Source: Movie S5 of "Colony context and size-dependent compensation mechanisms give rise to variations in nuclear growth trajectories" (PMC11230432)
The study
The authors film colonies of human induced pluripotent stem cells (WTC-11 line), which grow as flat, epithelial-like sheets, and measure the size and shape of individual nuclei in 3D over about two days.

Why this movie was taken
It shows the segmentation and tracking output for the "Small" colony, the smallest at the start of three untreated baseline colonies. The cells carry mEGFP-tagged lamin B1, which marks the nuclear lamina. Live 3D stacks were taken every 5 min on a spinning-disk confocal (20x/0.8 NA), from day 3 to day 5 after plating, with no medium change during filming. A deep-learning model outlined each nucleus in 3D. The single panel shows maximum projections of these computed masks, not raw fluorescence. Each colour is a track ID, to help follow one nucleus; it does not encode a measurement. Tracks were not linked through mitosis. Black is background. Clock in hours:minutes; scale bar 50 µm.

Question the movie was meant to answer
Can individual nuclei be outlined and followed over time, and how do they and the colony change?

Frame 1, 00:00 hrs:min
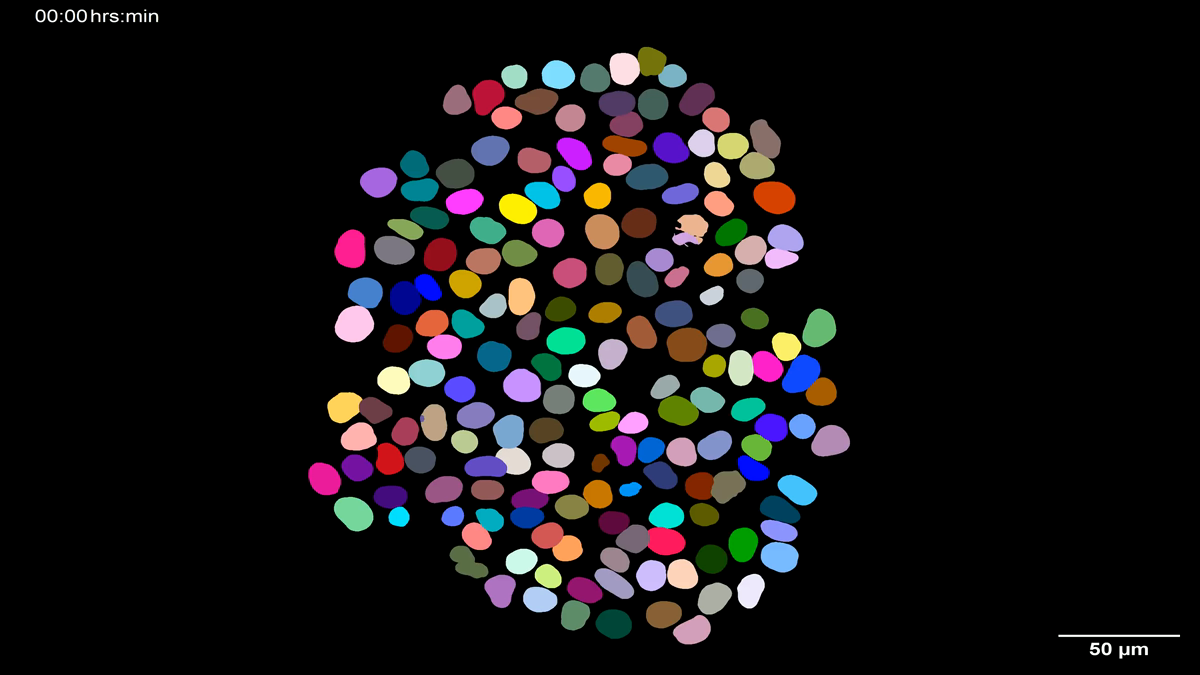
This is a colony of human iPS cells growing as a flat, epithelial-like sheet, in which each cell carries one nucleus bounded by a lamina of lamin filaments under the inner membrane. Tagged lamin B1 marks that shell, which the model has turned into filled masks, so cytoplasm and cell borders are invisible and the dark gaps between nuclei are mostly unseen cell bodies. In cycling cells generally, a nucleus re-forms small after mitosis, expands through interphase by importing protein and adding envelope, and then loses its lamina when the cell divides. Following nuclei every 5 min should show how far each grows and how the sheet changes as cells multiply.

At day 3 the colony is a compact island of about 180 nuclei, about 225 by 250 µm. Nuclei lie side by side with little overlap, as expected of a monolayer, and most are smooth ovals about 10–18 µm long. Their varied sizes show that different cycle stages coexist, though tilt and crowding also affect projected area. Two small neighbouring nuclei in the lower centre could be newborn sisters. In the upper interior, a ragged, split mask probably marks a cell in mitosis whose lamina is dispersed, but a dying cell or a segmentation error is possible; one frame cannot tell.

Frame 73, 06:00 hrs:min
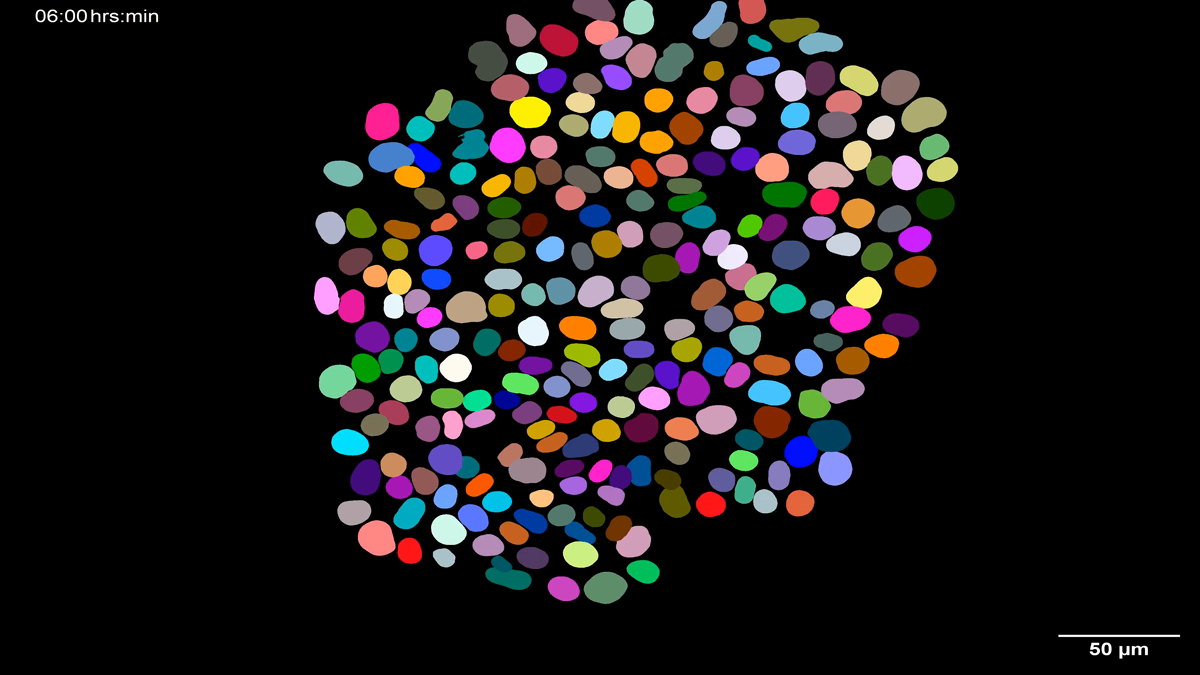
The colony is proliferating faster than it spreads, so the sheet is getting more crowded. Nuclei rise from about 180 to 250, while its width grows from about 225 to 265 µm. Much of the increase is a burst: about half of the new nuclei appear after 04:00, and median projected area falls from about 130 to 105 µm². Interior nuclei are now generally smaller and closer together, from new births plus crowding, whereas many rim nuclei stay broad, perhaps because edge cells spread flatter. So many divisions within two hours suggest that the cells' cycles are partly in step.

Division is the source: large interior nuclei vanish and smaller, newly tracked ones appear in their place. One such pair, in the upper interior, then visibly enlarges within two hours, as expected of early-interphase nuclear import and envelope growth. The original ragged mask is gone within 15 minutes, and by 00:30 two smooth nuclei flank its place about 20 µm apart, favouring mitosis over death.

The sheet also turns. Left-margin cells travel about 50 µm toward the now-clipped upper edge, upper cells move right and lower-left ones move left, a clockwise turn of about 10°. Opposite margins moving in opposite directions, over a substrate that shifts less than 3 µm in the paired brightfield recording, make this collective migration rather than stage drift.

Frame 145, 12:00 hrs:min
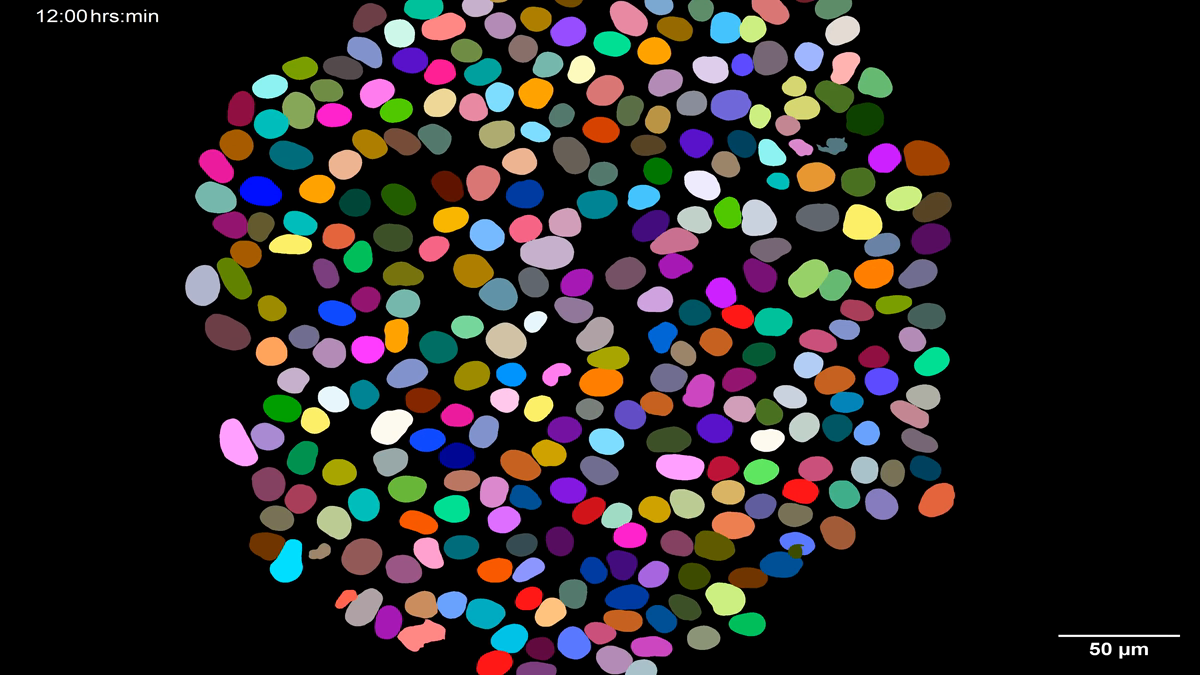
The colony is now spreading at least as fast as it proliferates, so the earlier crowding has eased. I count about 300 visible nuclei, an underestimate because upper and lower edges are clipped, while width rises from about 265 to 320 µm. Births slow after the earlier burst, interior nuclei sit farther apart, and median projected area recovers from about 105 to 125 µm², as many newborn nuclei enlarge together.

The sheet also turns as it expands, but now the opposite way, by about 17° anticlockwise. Tracked cells on the left margin move outward and down, lower cells move right and help fill the indented border, and right-margin cells move up. Stage drift cannot move opposite margins in opposite directions, so this is collective migration, probably coordinated through cell junctions and traction on the matrix. The reversal shows that the turning has no fixed direction.

Nuclei continue to cycle. One interior nucleus lengthens from about 15 to 22 µm, as expected of interphase growth, though flattening could contribute. A large neighbour vanishes near 11:00, small fragments appear there, and within an hour small, rounder nuclei occupy the spot. This fits lamina dispersal and reassembly at division, although the broken masks could partly be segmentation errors.

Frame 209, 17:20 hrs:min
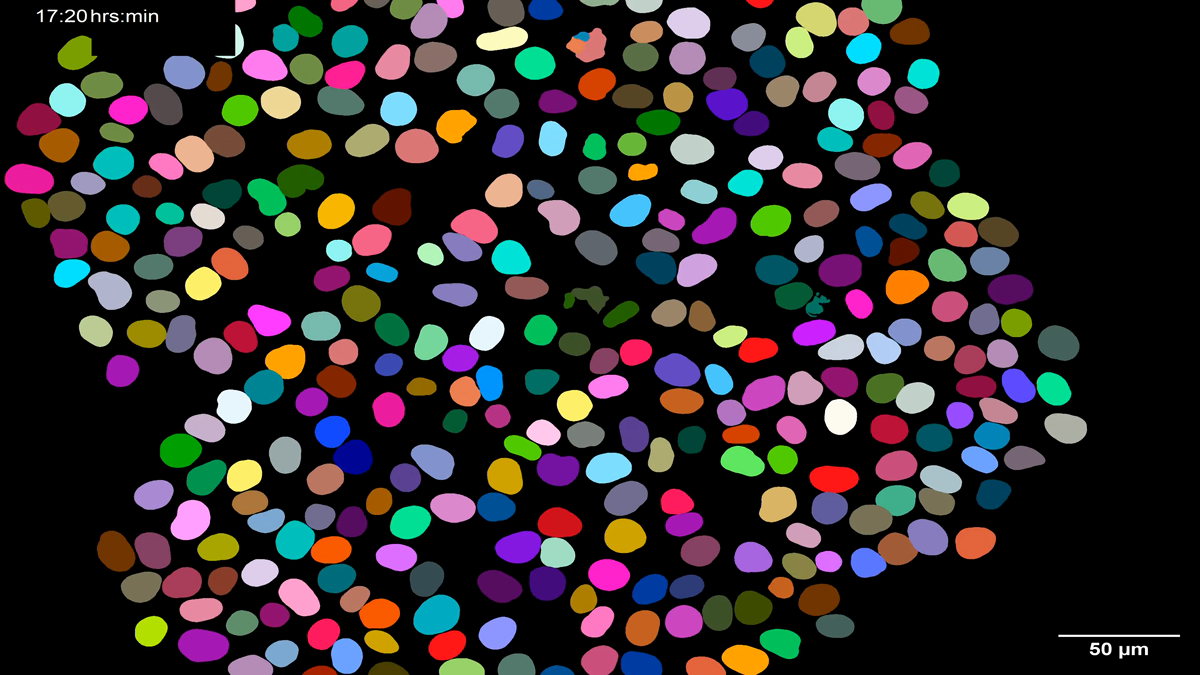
The colony is now mainly spreading, and it spreads faster than its nuclei multiply. Width climbs steadily from about 320 to 440 µm, while the nuclei in view rise only from about 305 to 335 (top and bottom still clipped), so gaps between nuclei widen. The earlier turning has given way to divergence: left-rim cells travel up to about 80 µm outward and right-rim cells about 50 µm the other way. Cells at both edges probably crawl on the matrix and stretch the followers joined to them.

Spreading is uneven. A large nucleus on the left rim disappears by 13:45, two smaller ones appear nearby, probably its daughters, and a notch deepens just below as the cells above and below advance. Division there may have briefly weakened the edge, but that is a guess.

Division continues inside. A dark interior nucleus present at 16:25 is replaced by 17:20 by two small neighbours. Several ragged masks may be mitotic cells with dispersed lamina, though dying cells or segmentation errors could look similar.

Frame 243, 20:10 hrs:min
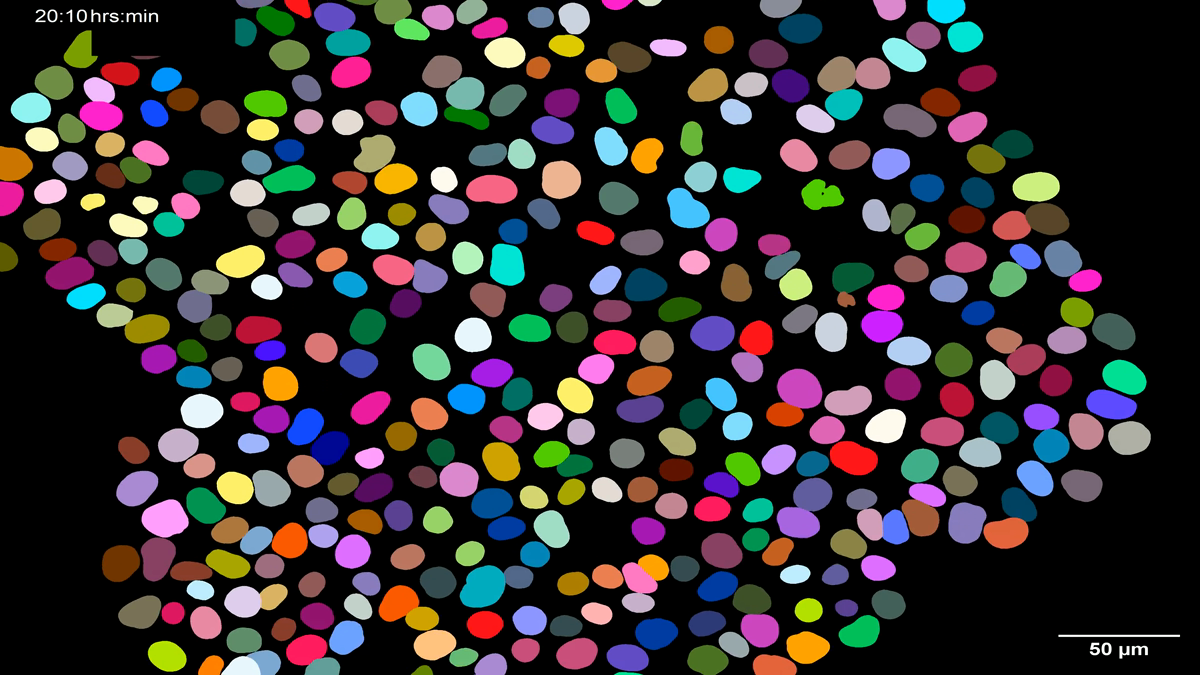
A second wave of division is sweeping the colony while its sheet keeps spreading. New nuclei appear at roughly one and a half times the rate of the previous five hours, the count in view rises from about 335 to 375, and median projected area falls from about 152 to 139 µm². This comes about 15 h after the first burst, near one cell cycle, so the cells that divided then are probably returning to mitosis partly in step. The left lobe leads: more than 20 large nuclei there give way to small pairs within three hours.

One upper-left nucleus is smooth until 17:50, ragged at 18:15 and replaced by two small nuclei by 18:45. Both persist, favouring lamina dispersal and reassembly over death. One daughter starts as a sliver about 6 µm across and broadens to about 10 µm within half an hour. Rapid post-mitotic import and envelope expansion probably contribute, though rotation of a flat telophase nucleus would look similar.

Right-rim cells advance about 25 µm, or roughly 9 µm/h; the left rim has reached the field edge, so total width can no longer be measured. Below the left notch, a large rim nucleus gives way to two smaller ones, probably daughters, and the notch does not deepen. This weakens my guess that division opened it.

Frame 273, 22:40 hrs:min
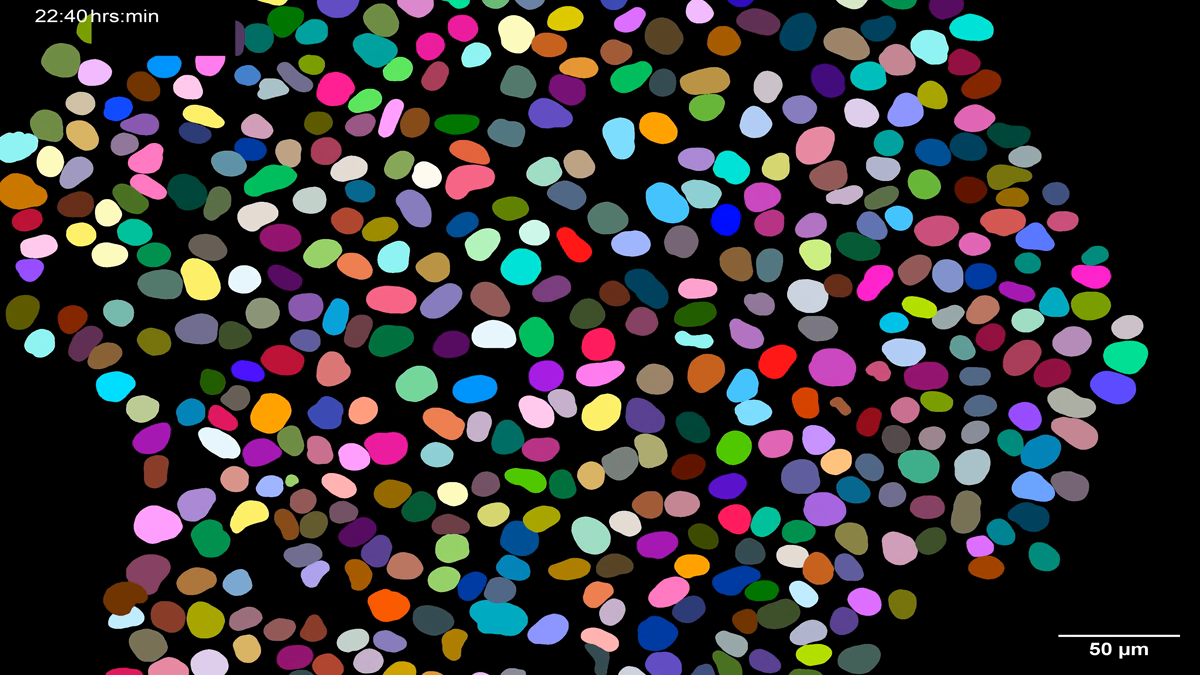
The second division wave is passing through the right half of the colony, while the right edge stops advancing. A cluster near that margin divides within about two hours: by 20:35 two large lower-right rim nuclei have lost their masks, and by 21:00 smaller nuclei occupy the space. Just inside, at least four more large nuclei turn ragged or vanish by 21:25, and small ones take their places. The empty interval fits lamina dispersal, and the persistent small nuclei favour division over death. Births also continue on the left and in the middle, lifting the count in view from about 375 to 420. One probable daughter broadens from about 10 to 12–13 µm in 100 minutes, consistent with early interphase growth.

Right-rim nuclei shift up less than 10 µm with almost no outward movement, while some interior nuclei behind them move about 14 µm toward the edge, so this region becomes crowded. Mitotic rounding may have reduced traction, but a pause in crawling would look similar.

On the opposite margin, cells move down 15–35 µm and the notch becomes shallower. These opposed movements indicate renewed collective rearrangement, with neighbours closing the indentation rather than division alone filling it.

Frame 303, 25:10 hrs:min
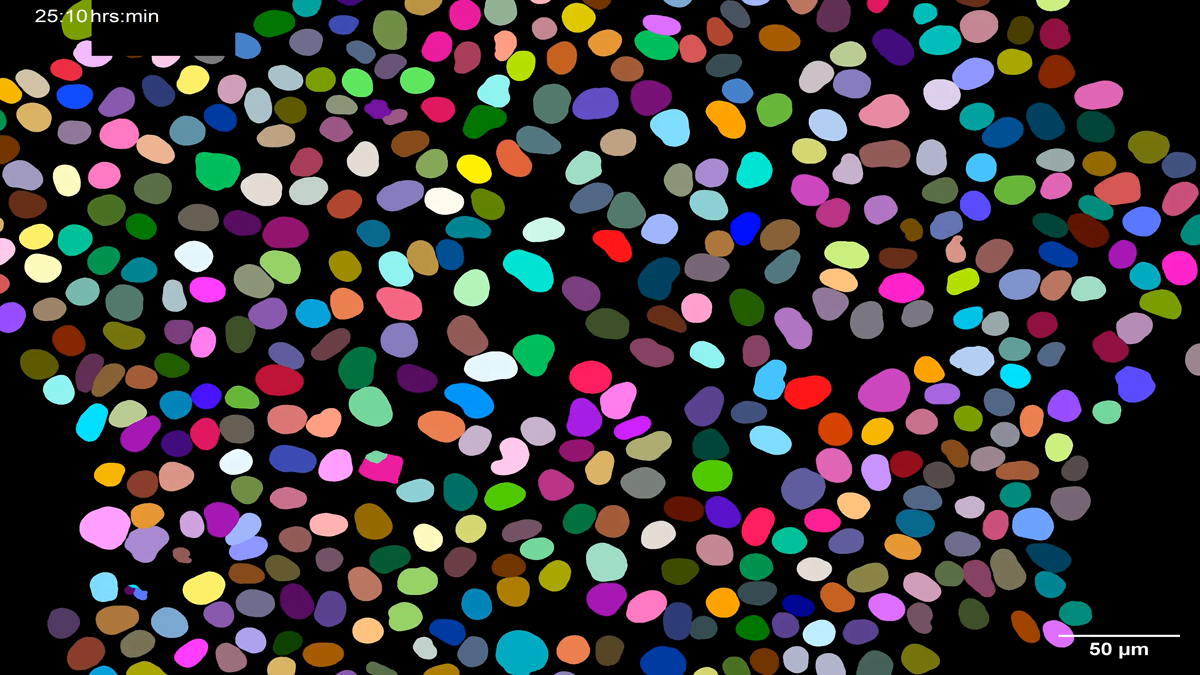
The colony has resumed rapid spreading, and the sheet is now being stretched from its middle. Displacement increases with distance from the centre: central nuclei barely move, those partway to the right margin shift about 20–30 µm, and upper-right rim nuclei travel about 35–50 µm, or roughly 15–20 µm/h. Left-side nuclei move roughly 10–25 µm the opposite way, and central gaps widen. Stage drift cannot produce this gradient. Edge cells probably pull followers through adherens junctions, although inner cells may also crawl.

The lower-right rim moves mostly downward by 15–25 µm, leaving a shallow bay beneath the advancing lobe. Because the fastest advance is away from the recent division cluster, recovery from mitotic rounding cannot alone explain the restart.

Division continues inside the advancing region. One large nucleus is ragged at 23:55, absent at 24:20 and replaced by two smaller nuclei by 24:45, fitting lamina dispersal and reassembly. A neighbour follows about 25 minutes later; its two small replacements include one curved, ragged mask, so death or missegmentation remains possible.

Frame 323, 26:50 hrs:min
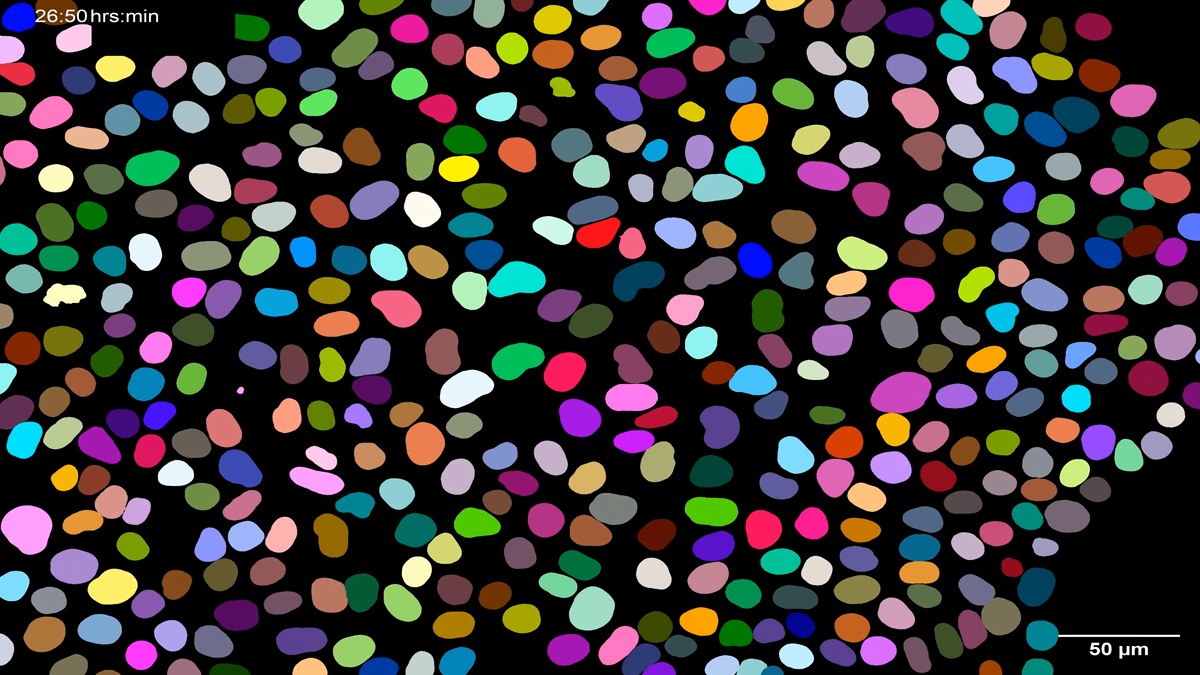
The colony keeps stretching from its middle, but the fastest spreading has switched sides. Left-side nuclei travel about 20–37 µm outward, fastest at the rim (about 20 µm/h), central ones only about 5–7 µm, and upper-right rim nuclei 15–20 µm the other way. Cells on each side therefore seem to advance in separate bouts, probably by crawling while junctions drag their neighbours. The lower-right rim instead slides down and slightly inward, so its bay opens further.

Division continues in the stretched left interior. One large nucleus disappears by 25:45, thin slivers appear nearby at 26:15, and by 26:35 two smooth nuclei occupy the area. One rounds out further by 26:50, fitting lamina dispersal, reassembly and early nuclear expansion. The two broken masks near the left rim at 25:10 become smooth, persistent nuclei within 15 minutes, also favouring late mitosis over death. Another large nucleus loses its mask between 26:35 and 26:50, leaving only a speck, and a neighbour turns ragged. Both may be entering mitosis, but their outcomes are not yet visible.

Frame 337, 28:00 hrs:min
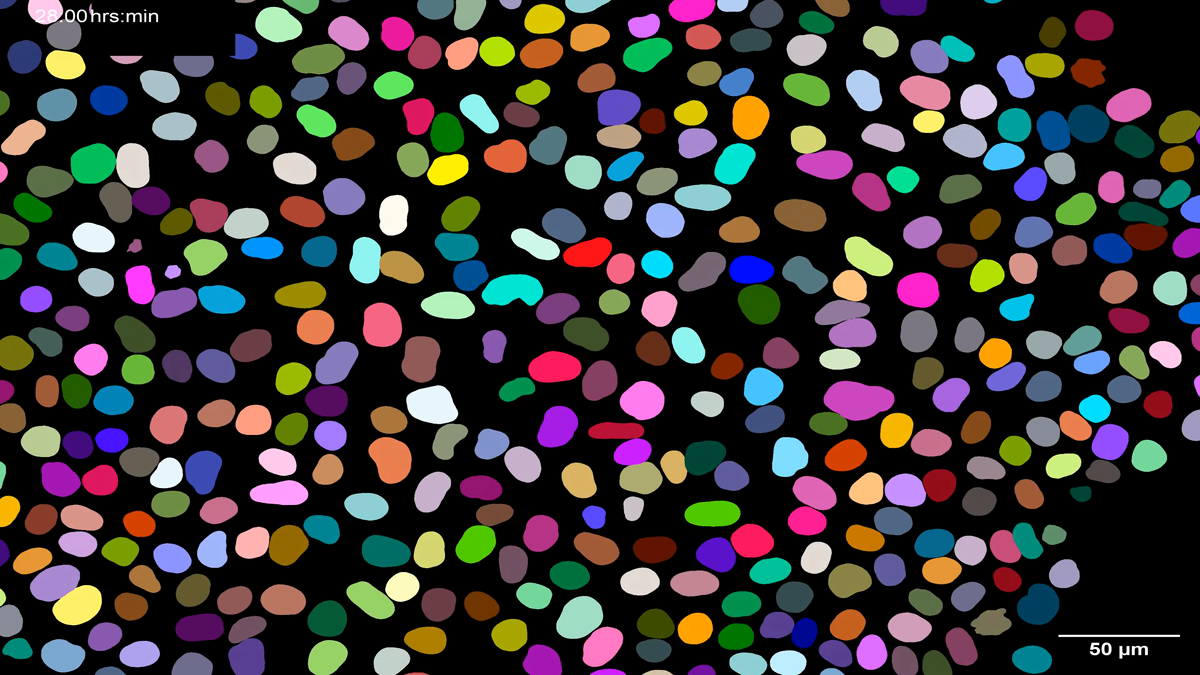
The colony keeps spreading, but one-sidedly: left-hand nuclei travel about 17–26 µm outward (roughly 15–22 µm/h), central ones mostly under 8 µm and mid-right rim nuclei about 8 µm, while the upper-right rim almost stalls. This supports separate bouts of advance, with left-edge cells probably pulling junction-linked followers.

Both cells left unresolved at 26:50 have divided. The one reduced to a speck yields two small nuclei by 27:15. Its ragged neighbour has no mask at 27:00–27:15, then two nuclei appear by 27:25 and smooth out, as expected of lamina dispersal and reassembly. Nearby, two 27:00 slivers about 9 by 6 µm become smooth nuclei roughly 13 by 10 µm by 28:00, consistent with early import and envelope expansion, though rotation could contribute.

Division also reaches the stretched centre: at least three large nuclei give way to small pairs. Stretch promotes division in some other epithelia, but overall births have fallen to about a third of their rate in the second wave even though the sheet is being pulled apart. Stretch is therefore not visibly raising the division rate here; the colony is more likely between waves. A rim nucleus in the lower-right bay is likewise replaced by two small ones.

